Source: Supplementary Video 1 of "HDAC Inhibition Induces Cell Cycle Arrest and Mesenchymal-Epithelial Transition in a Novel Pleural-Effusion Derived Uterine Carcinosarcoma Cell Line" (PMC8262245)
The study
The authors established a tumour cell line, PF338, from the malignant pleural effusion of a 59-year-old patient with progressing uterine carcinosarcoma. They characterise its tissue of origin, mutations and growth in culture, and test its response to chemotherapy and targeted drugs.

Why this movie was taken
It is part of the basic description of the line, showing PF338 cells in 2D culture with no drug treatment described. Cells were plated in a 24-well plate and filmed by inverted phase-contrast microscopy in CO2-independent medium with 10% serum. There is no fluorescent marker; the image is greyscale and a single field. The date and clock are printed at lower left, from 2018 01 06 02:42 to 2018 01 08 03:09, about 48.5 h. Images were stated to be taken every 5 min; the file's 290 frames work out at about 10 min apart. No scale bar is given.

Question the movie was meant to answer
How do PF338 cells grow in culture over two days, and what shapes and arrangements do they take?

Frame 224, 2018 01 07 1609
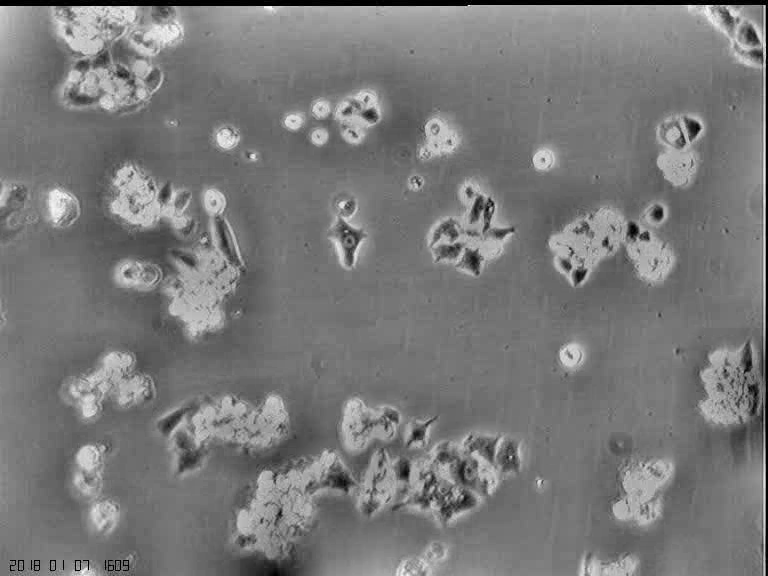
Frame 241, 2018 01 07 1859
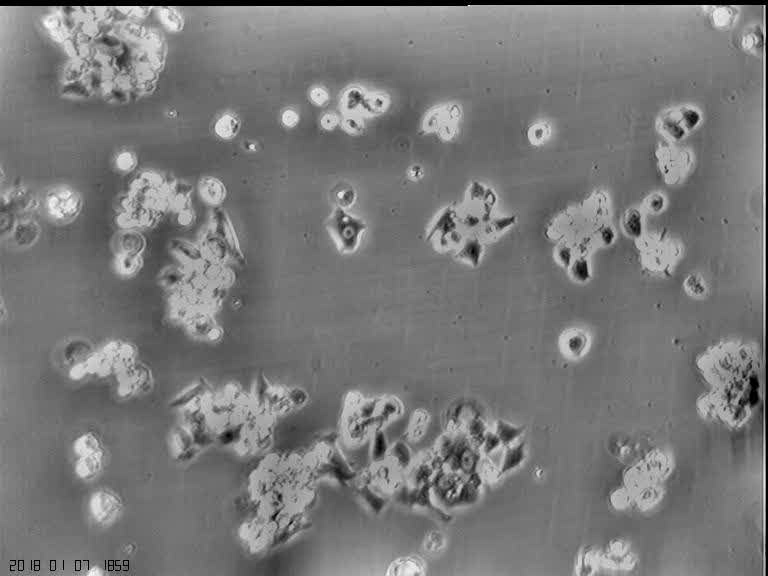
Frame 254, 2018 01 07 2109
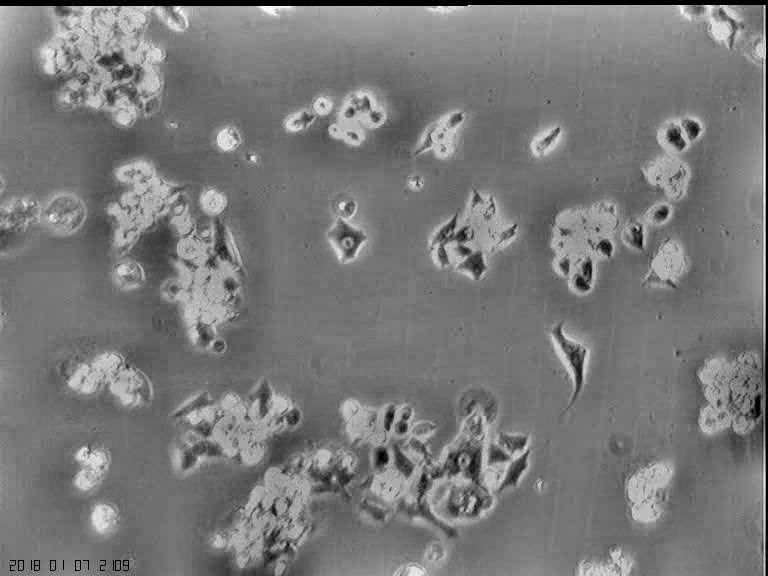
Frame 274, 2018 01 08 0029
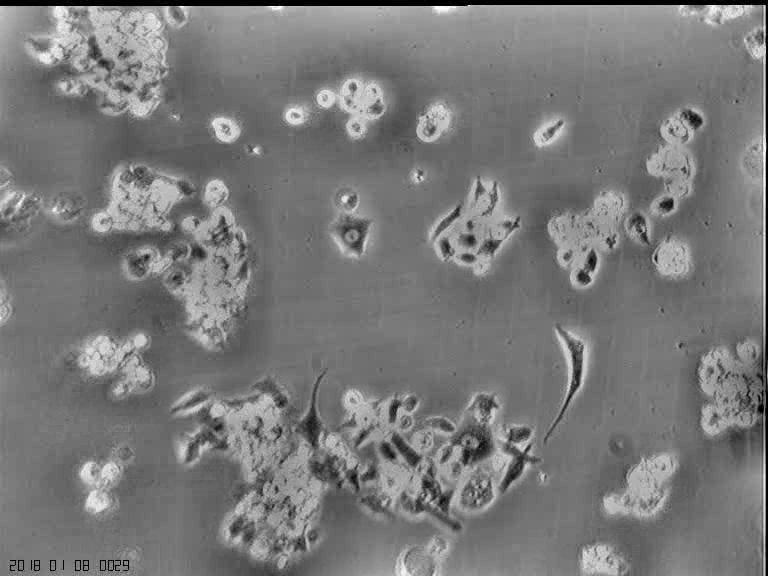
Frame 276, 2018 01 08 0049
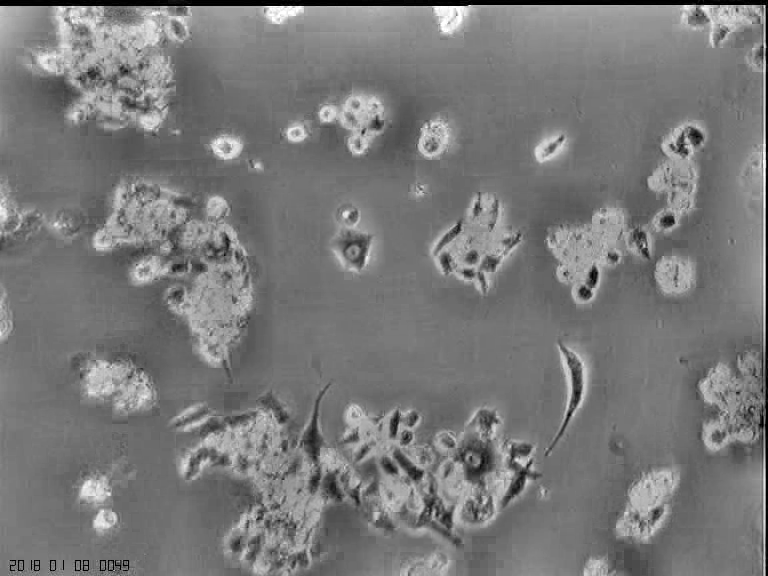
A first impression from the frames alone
Unconnected cells spread within the same hour. Seen: between about 1859 and 2029 on 7 January the lone cell, round for most of the movie, becomes a spindle, while a separate single cell and a separate small group become elongated or pointed. They share no visible contact. Inference: a common cue, such as temperature, pH, secreted factor or matrix build-up, may have pushed several cells past an adhesion threshold together. Chance is the main alternative.

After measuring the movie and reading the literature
Four separate cells flatten together, probably by coincidence
Over about an hour, 4 of 20 separate cells or clumps (one only slightly) stretched out without touching, but cells in this field flatten and round up so often that such a coincidence is expected without any shared signal, although one field cannot exclude a weak one.

The first reader saw real behaviour. Between about 19:09 and 20:10 on 7 January a single upper cell grew a point (aspect ratio 1.13 to 1.48, frames 241-243), a small group became pointed at about 242-245, an upper cell turned slightly oval, and the lone cell began to stretch at 246-247, passing an aspect ratio of 2 by 252. That is 4 of 20 separate objects, one weakly; 6 of 9 small objects did not change. They do not touch and the clock is regular.

Does an hour with four such events need a common cause? The limit comes first: the tests find no synchrony, but adding 3-4 simultaneous events would have been noticed in only 5-35% of searches, whereas 8 would be noticed in 77-100%. The data therefore speak against a field-wide trigger, not against a weak cue on a few cells.

PF338 cells here constantly flatten and round up: 45 rises and 34 falls in aspect ratio in shape tracks. Across the whole field, frames 241-250 are not unusual (p 0.14-0.52) and many regions retract in the same minutes. In the sparse centre, raw tile counts were high, reached in 5-9% of windows, but one cell fills several tiles. Merged by object, 2-7 events compare with late means of 1.7-3.4. One of six settings was nominally unusual for this exact window (p 0.035-0.048), none after allowing for the search (p 0.77-1.0), even with a rising event rate. The busiest stretch was usually frames 166-177.

The histories differ too. The lone cell had more than doubled its area while still round. The single upper cell had been a spindle, rounded by frame 182 and then re-spread. The small group rounded again by about 275. Flattening becomes commoner over two days, partly with growth and focus; gradual adaptation to the dish is an inference.

Video 2 also shows individual spreading and retraction. The paper reports biphasic growth but no onset timing (all figures opened). PMC6310885 describes spreading as asynchronous across a population, and PMC6369430 treats onset as a stochastic step.

Seen: four staggered shape changes. Untested: their cause. Coincidence is about 80% likely. The unreleased neighbouring fields and an incubator log would settle it.

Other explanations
1. Shared environmental cue (temperature, pH, jolt), about 7%. For: four objects in about 1 h; a 4.6 px shift at frame 245. Against: the single upper cell started at 242, before the shift; larger shifts at 169, 191, 254, 276 are routine; no clock gap; 6 of 9 small objects do not respond and some regions retract. Untested: no temperature or pH log was found.
2. Secreted factor or matrix build-up, about 6%. For: phase-dark pixels rise from about 6,300 to 18,000 over the movie, partly through growth and sharper focus (sharpness 0.3-0.4 early, 0.75-0.9 late). Against: this predicts a gradual rise, not a one-hour trigger. Untested: no marker.
3. Cell-cycle timing, respreading after rounding near division, about 6%. For: the upper cell rounded at about 182 and the 'daughter' at about 196-202. Against: no division established, gaps differ, and the lone cell was round in 96% of tracked frames before 239.
4. Imaging artefact, about 1%. Changes persist for tens of frames and are seen in raw crops.

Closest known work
Nearest: PMC6310885 (opened passages): fibroblasts and cancer cells start spreading asynchronously at population level, often anisotropically, and after microtubule loss sometimes reversibly. Same: unsynchronised onsets. Differs: freshly plated cells, minutes to hours, other lines.
PMC6369430 (opened passages): onset as a stochastic, nucleation-like step with a lag that depends on temperature. Same: isolated round cells beginning to spread. Differs: soon after plating. Its temperature dependence keeps rival 1 possible.
PMC12130125 (opened passages): uterine carcinosarcoma line with spindle and small-round sublines; stills, no switching.
PMC10165398, PMC7614879 (not opened; abstract openings): interphase rounding, and Ras-altered respreading after mitosis.
Left as new: only that PF338 cells respread many hours into culture, a descriptive detail of one line.

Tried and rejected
Aspect-ratio tracking with time shifts: finds the two clear single-cell events, misses the small group and daughter. Whole-field tile detector. Sparse-region tile detector: hinted at clustering, but several tiles count one cell; merging by object mostly removed it. Poisson estimate for four onsets: p 0.01-0.19 for one preset window, 0.23-0.98 over 19. Rising-rate null and injection power test: conclusion unchanged, power poor for 3-4 events. Literature search for synchronous spreading of unconnected cells: nothing relevant. Not possible: neighbouring fields, incubator log.

